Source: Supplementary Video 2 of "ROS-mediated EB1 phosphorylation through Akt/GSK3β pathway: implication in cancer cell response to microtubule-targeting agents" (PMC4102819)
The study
The authors use human cancer cell lines to ask whether reactive oxygen species from mitochondria, and phosphorylation of the microtubule plus-end protein EB1, affect microtubules and the response to microtubule-targeting drugs.

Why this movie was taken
It belongs to a set of three comparing U87-MG human glioblastoma cells stably expressing EB1-GFP, either normal or with one residue changed to alanine so that it cannot be phosphorylated (T166A or S155A). This file is probably the T166A mutant; there is no caption or label, and from the file numbering alone it could be S155A. The cells appear to be without drug. EB1-GFP marks growing microtubule plus-ends as short comet-like streaks, seen here dark on a light background. Single panel, widefield fluorescence, 60x objective; 31 images at 2 s intervals, about 1 min in all. No printed clock or scale bar.

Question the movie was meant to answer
What do the EB1 comets look like, and how do they move, grow and disappear over time in cells carrying this version of EB1?

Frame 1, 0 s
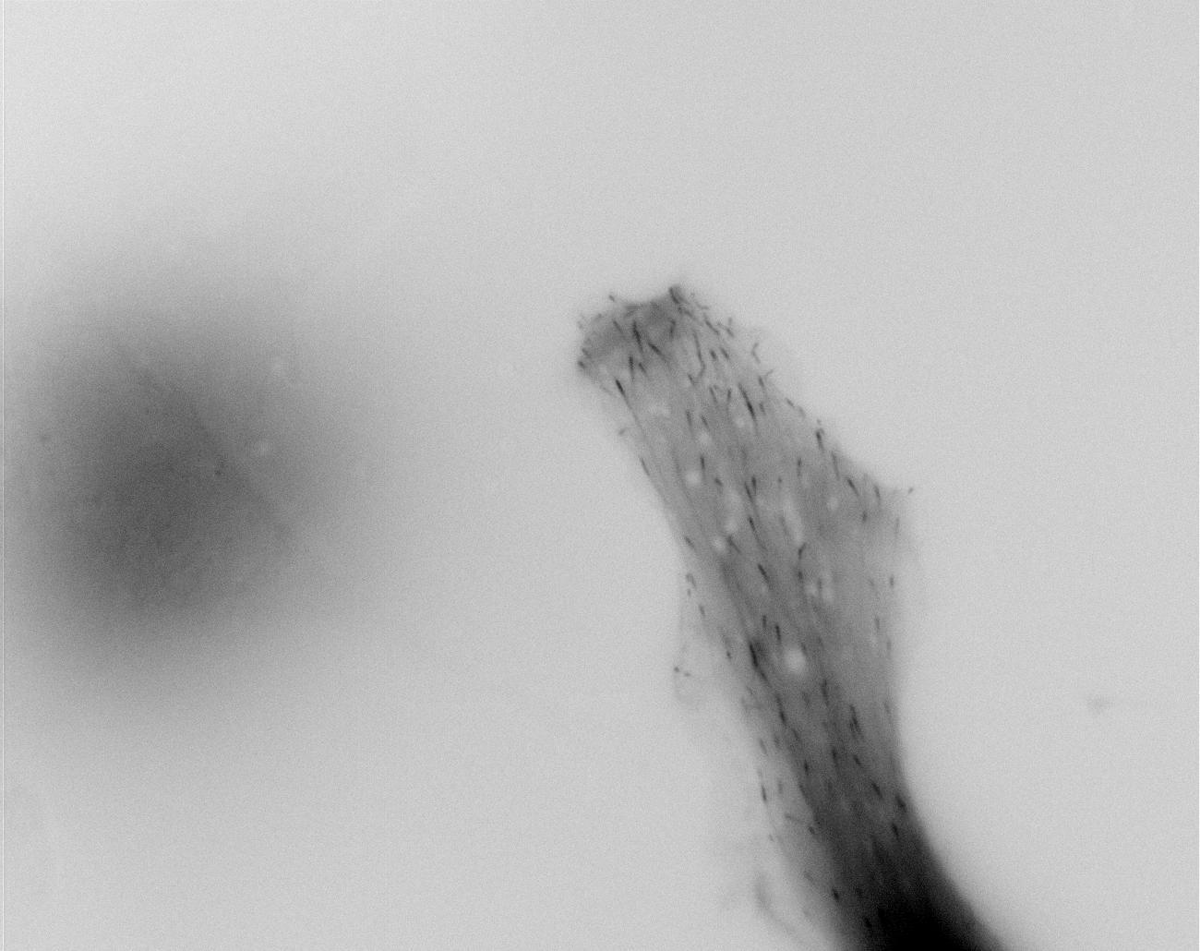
Microtubules in this U87-MG glioblastoma cell grow by adding GTP-tubulin at their plus ends, and EB1 recognises the young lattice there. As the lattice matures after GTP hydrolysis, EB1's binding sites are lost, so each growing end carries a comet, densest near the tip and fading behind. When growth stops, known work shows the comet disappears within seconds. EB1 also recruits other plus-end proteins, helping microtubules explore and engage the cortex. The mutated residue, probably T166 (possibly S155), lies in the linker between EB1's microtubule-binding and dimerisation domains; the movie asks whether comets still form and turn over normally without phosphorylation there.

The mutant EB1 clearly still tracks ends: dozens of discrete comets fill the broad cell extension, so many microtubules are growing at once. Most lie along its long axis, indicating a parallel array, probably growing outward from the thick, densely labelled part of the cell, though one frame cannot give direction. At the distal edge comets crowd, and some bend or lie obliquely, as if ends are meeting or following the cortex. Unbound EB1-GFP gives the cytoplasmic haze, excluded from round vesicles or vacuoles, and faint lines behind some comets suggest weak lattice binding. The blurred neighbour is probably a rounded cell above focus.

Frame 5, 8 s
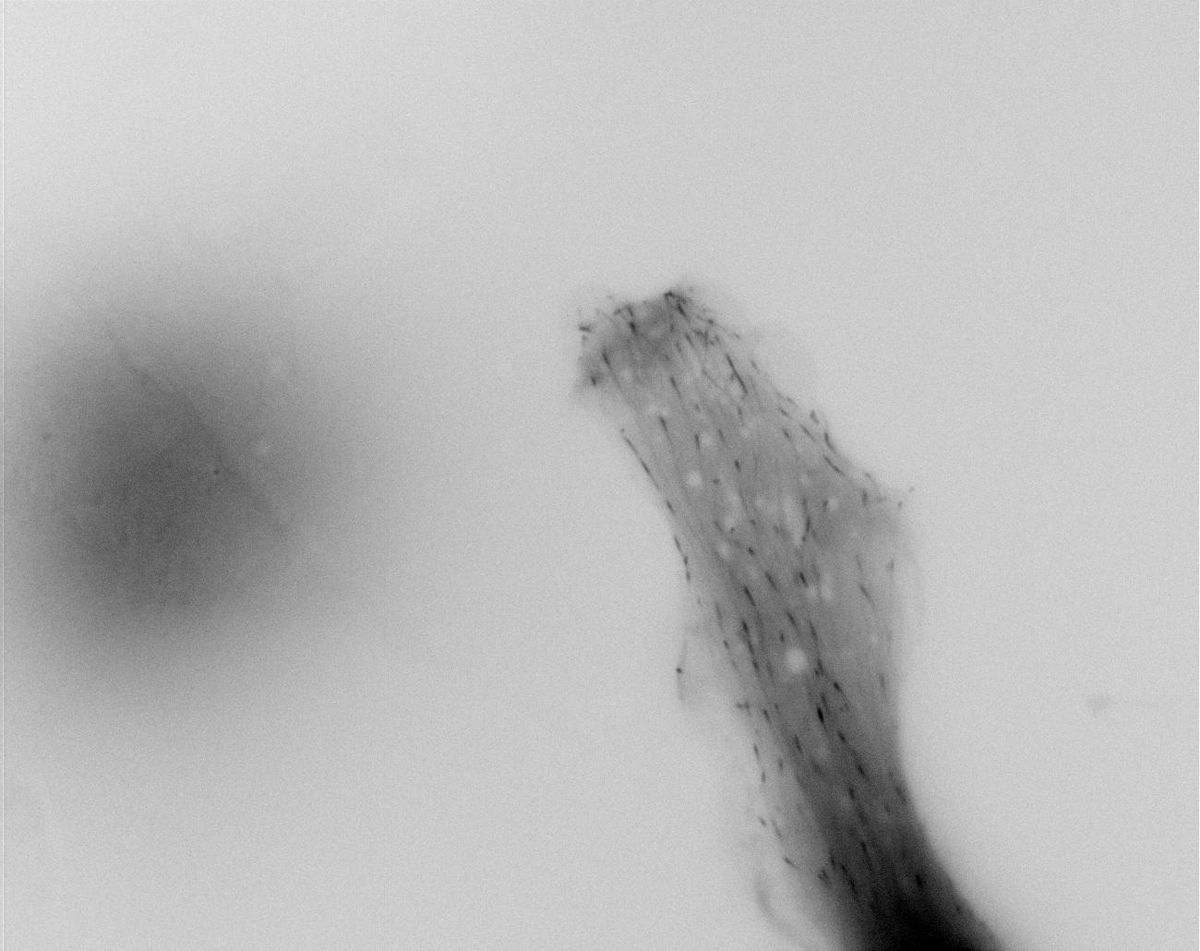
Microtubules in the extension are growing outward, which supports the direction the first note could only suggest. Along the edge facing the neighbouring cell, successive comets shift distally frame after frame, and by 8 s they form a file following the margin, as expected if plus ends grow along a shared path, perhaps beside older microtubules. The residue's loss therefore does not stop EB1 from following advancing tips: EB1 must keep binding newly added lattice in front while leaving the ageing lattice behind.

The dense cluster beside the large vacuole has given way to separate comets, probably as several ends grew apart, although some may have stopped. At the distal edge, comets keep crowding while the outline barely advances, so ends reaching the cortex must pause, turn or lose growth. The cell does protrude on the flank away from the neighbour: just behind the distal edge, a smooth, faint dome of diffuse EB1-GFP enlarges from 0 to 8 s. It is probably a thin lamella or bleb driven by actin or pressure, since almost all comets stay at its base. Without an identified wild-type cell, normal growth speed cannot be judged.

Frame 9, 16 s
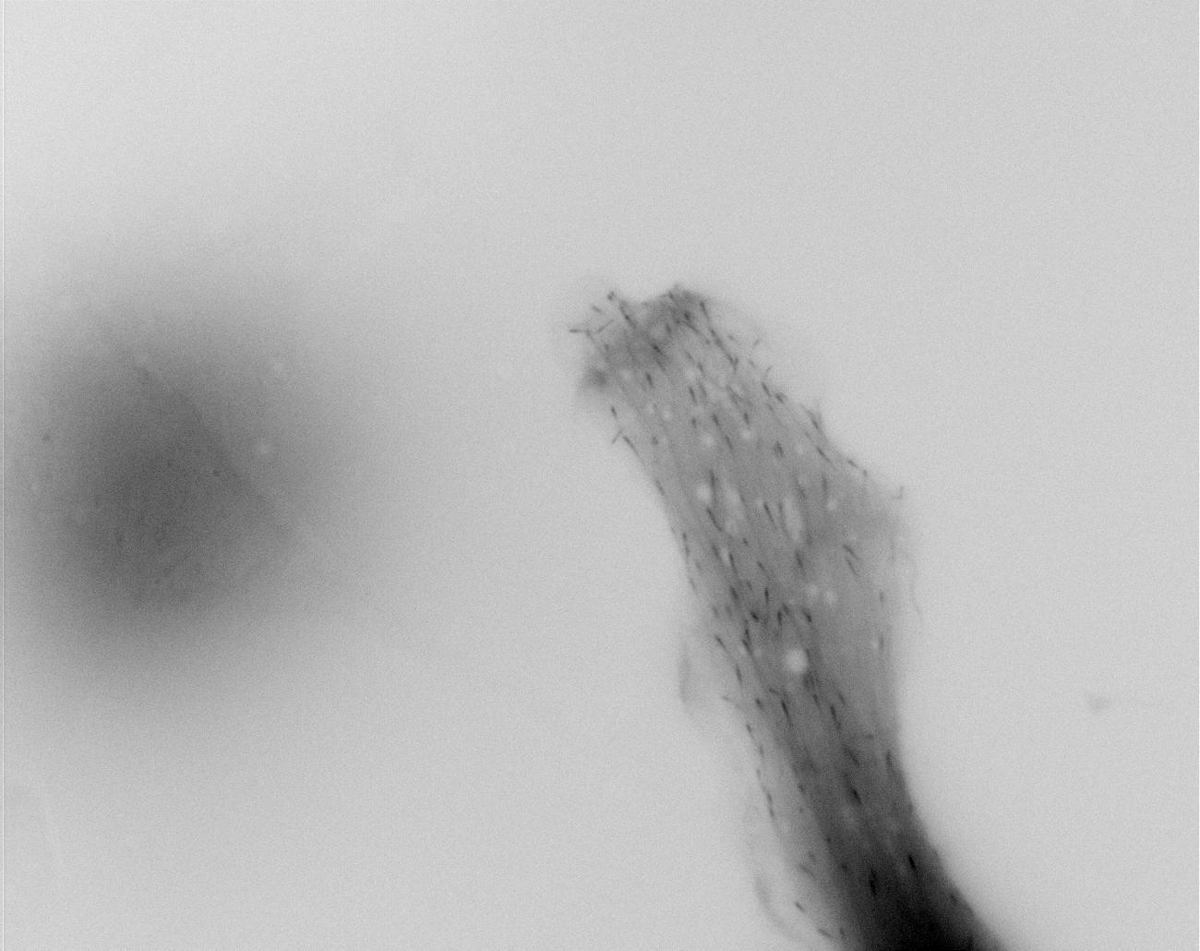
Microtubule growth is now starting and stopping at different places while the array as a whole stays in balance. In the thin flap beside the extension, one comet holds its position at the rim from 8 to 10 s, dims at 12 s and is gone by 14 s. This is what a stalled plus end would do as its cap matures and EB1 lets go, although the end could also have left focus. Fresh comets keep arriving from the thick part of the cell, so new growth must roughly replace what ends, by nucleation or rescue that cannot be distinguished here.

On the margin facing the neighbour, the file of comets reaches a kink at 10 s and splits: by 12 s one end has turned sharply outward and hardly advances, while the next passes it and continues distally. The cortex can therefore trap one end without closing the track. At the distal corner beyond, comets splay by 12–16 s, probably steered by the cortex or by loss of neighbouring tracks. Beside the large vacuole, comets gather again, so such clusters look like transient crossings. The flank dome keeps spreading until about 14 s with few comets inside, so microtubule growth is probably not what pushes it out.

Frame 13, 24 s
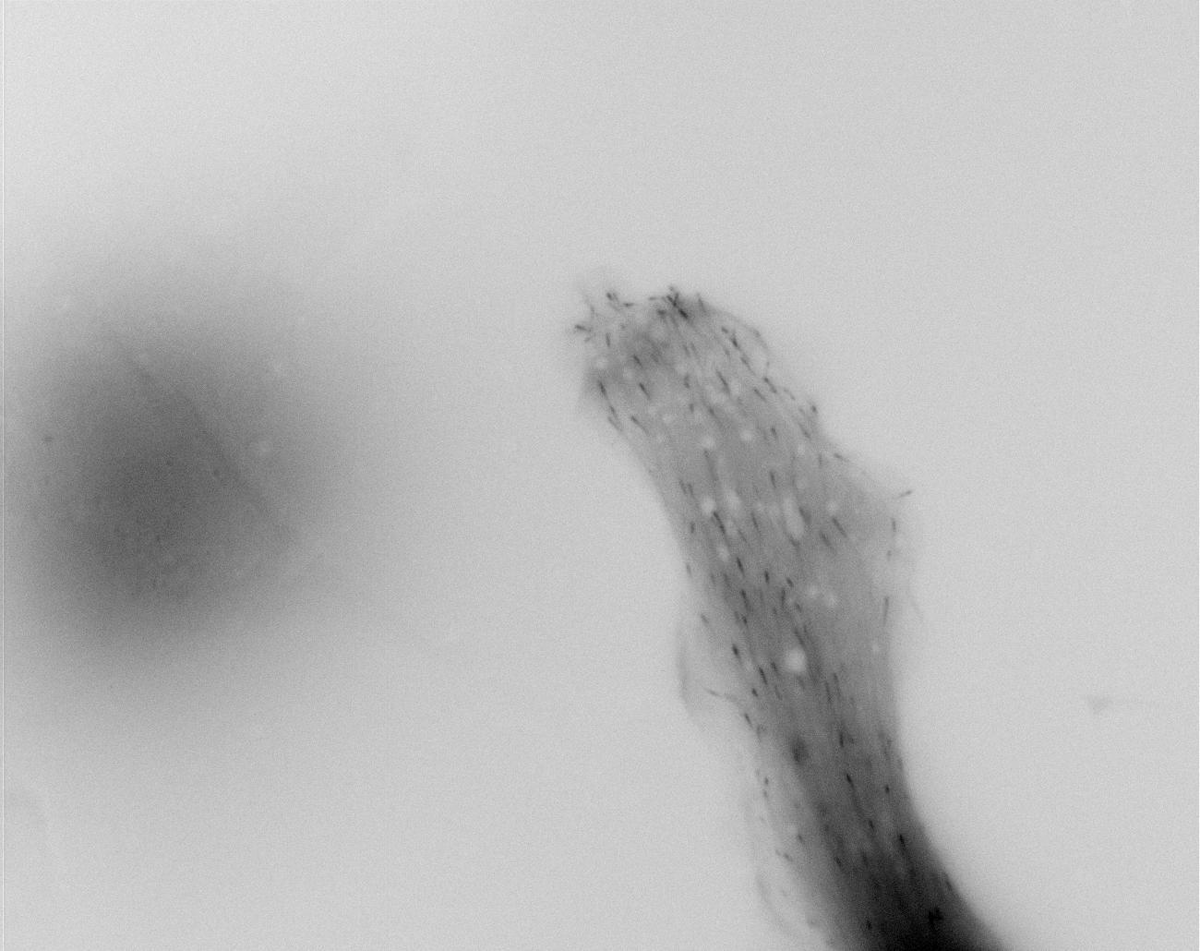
Individual plus ends now show that the cell's edge steers growth without always ending it. Along the margin below the extension's pointed shoulder, comets keep advancing distally, so this side is also an outward track. At the shoulder's tip, a comet stays in the corner throughout and by 22–24 s points outward. The end is probably still adding tubulin as it swings or presses into the corner, since EB1 should fade from a fully stalled end, though a second end could have replaced it.

Near the thin flap, a microtubule curves out of the parallel array by 18–20 s, and its comet weakens by 24 s, consistent with growth slowing where few neighbouring tracks guide it. On the flank away from the neighbour, the faint dome thins, and from 16 s a curved line of EB1-GFP runs from the distal peak around to the flank, with a comet sitting on it at 18–24 s. Because the line continues past the comet on both sides, it is more likely the rim of a withdrawing or folding lamella, thickened by cytoplasm, than one microtubule's lattice. Beside the large vacuole, the oblique cluster has again resolved into mostly parallel comets, supporting transient crossings.

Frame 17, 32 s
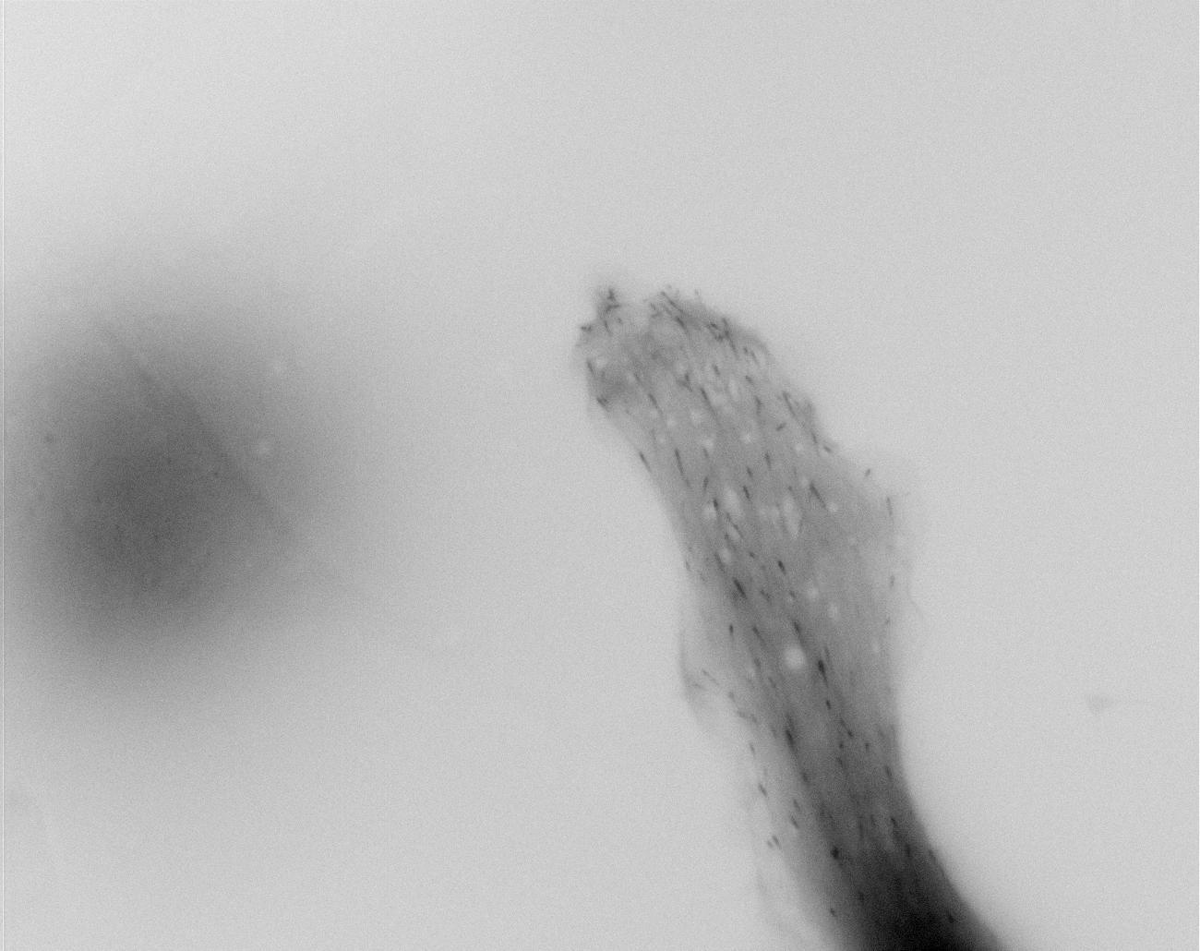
Some plus ends lose EB1 after reaching the cell edge while others keep growing beside them, so the cortex both ends and redirects growth. The comet in the shoulder's pointed corner, crisp at 24 s, fades over the next few seconds to a trace by 30–32 s. Its cap has probably matured after growth stalled, although it may have tilted out of focus. Around that same corner a new faint, smooth dome of diffuse EB1-GFP swells outward, clear by 28 s and larger by 32 s, so the cell is extending a thin protrusion there while the few ends present advance little.

In the thin flap, I would revise the idea that growth was simply dying out: from 28 s two comets lie there, slightly farther into the flap, so growth resumed or a second end followed the same path.

The crossing cluster on the distal edge loosens into oblique, mostly parallel comets, while ends gather in the small corner projection facing the neighbour by 32 s. On the opposite flank, the curved rim moves inward and the space behind it fills with diffuse EB1-GFP and comets by 28–32 s, as expected if the withdrawn lamella has folded into thicker cytoplasm. Comets elsewhere remain numerous, so growth still balances loss with this EB1.

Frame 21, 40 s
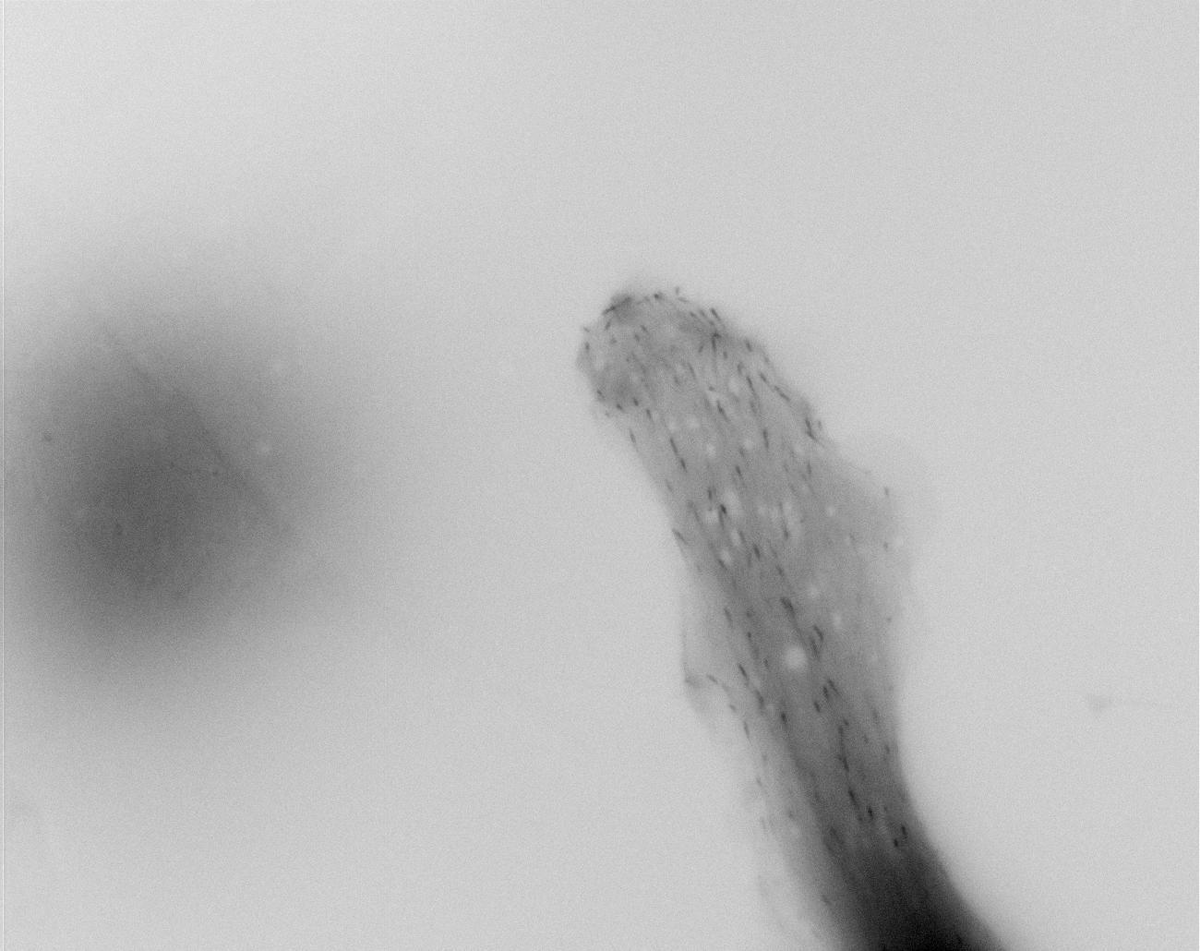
The cell edge is now moving relative to the microtubules. The small corner projection facing the neighbour, where plus ends had gathered, pulls back from about 36 s, while the notch beside it fills forward from 34 s, so by 40 s the distal margin is smooth and convex. EB1 comets in the projection go from a dense, pointed cluster to a few, one of them lying along the new edge. Actin-based retraction probably folds or pushes these ends inward. The diffuse EB1-GFP patch left there fits locally thicker cytoplasm, though a focus change could contribute.

At the shoulder, the faint dome keeps spreading beyond the pointed corner. One end reaches the corner by 34–36 s, but few comets remain there by 40 s and almost none enter the dome, so this protrusion too advances ahead of microtubules.

In the thin flap, a comet reaches the outer edge and stays there to 40 s with another behind it on the same curved path. This supports several ends sharing that route, and EB1's persistence suggests slow growth continues against the edge. The dense spot beside the large vacuole creeps outward, then resolves into separate comets, again fitting a transient overlap.

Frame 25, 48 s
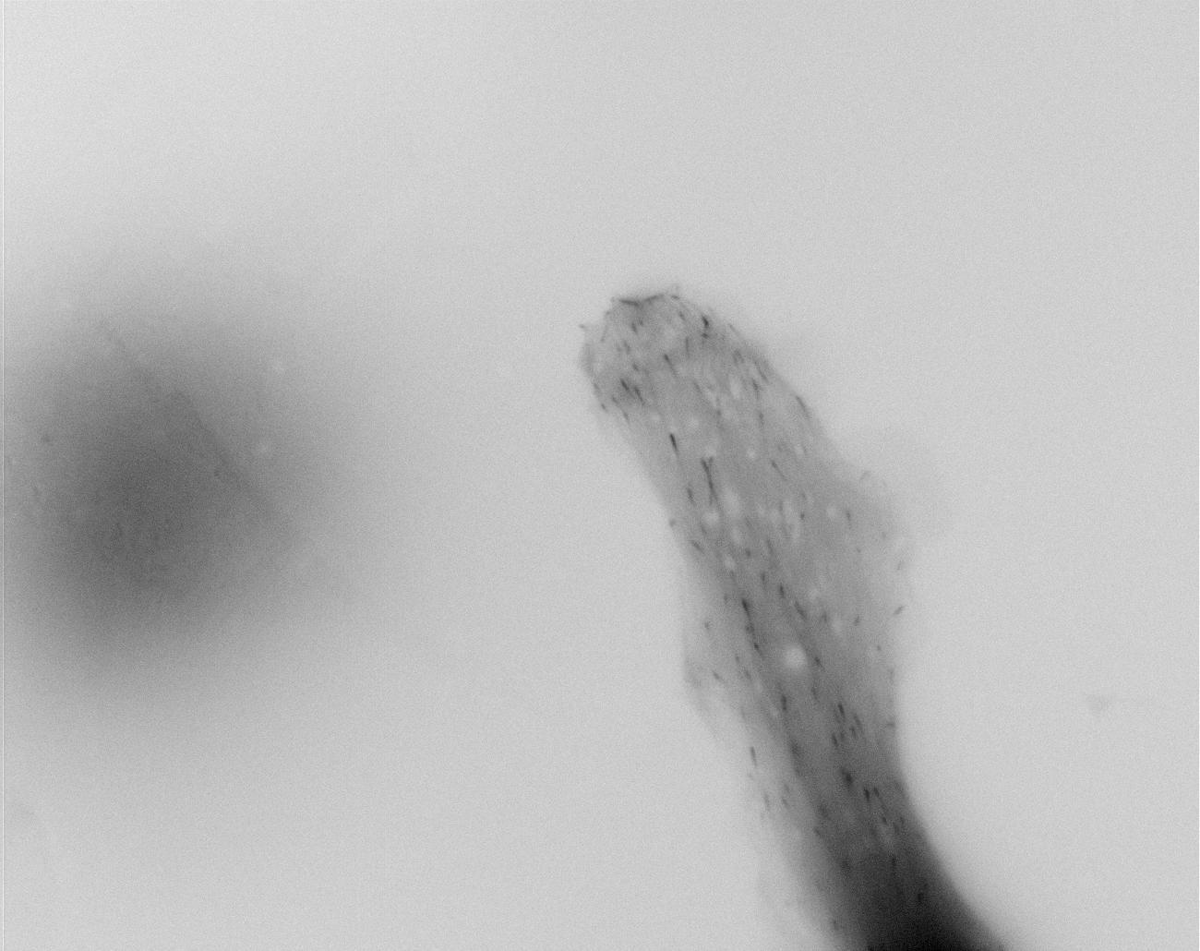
Plus ends at the distal edge are now probably being turned to run along the cortex. Separate comets at the tip give way by 46–48 s to a nearly continuous EB1 line following the margin, which flattens from its convex shape. Several ends may grow there nose to tail, since one comet should not be that long, but part of the line may be folded edge cytoplasm. On the flank away from the neighbour, several comets converge into a star-shaped knot at 40–46 s, so ends from different tracks meet where the folded margin narrows their path. On the side facing the neighbour, behind the retracted corner, other comets gather but stay mostly parallel, still guided by the array.

Guidance is weaker at the thin sides. On the margin below the shoulder, a nearly stationary EB1 spot becomes an oblique comet edging outward by 46–48 s, suggesting slow growth resumed or another end arrived. In the flap opposite, the outer-edge comet fades, as expected if growth there finally stalled. The shoulder's faint dome is larger again and still nearly empty of comets. Behind the tip, two elongated comets form a narrow V, probably overlapping ends or longer caps. Growth remains abundant.

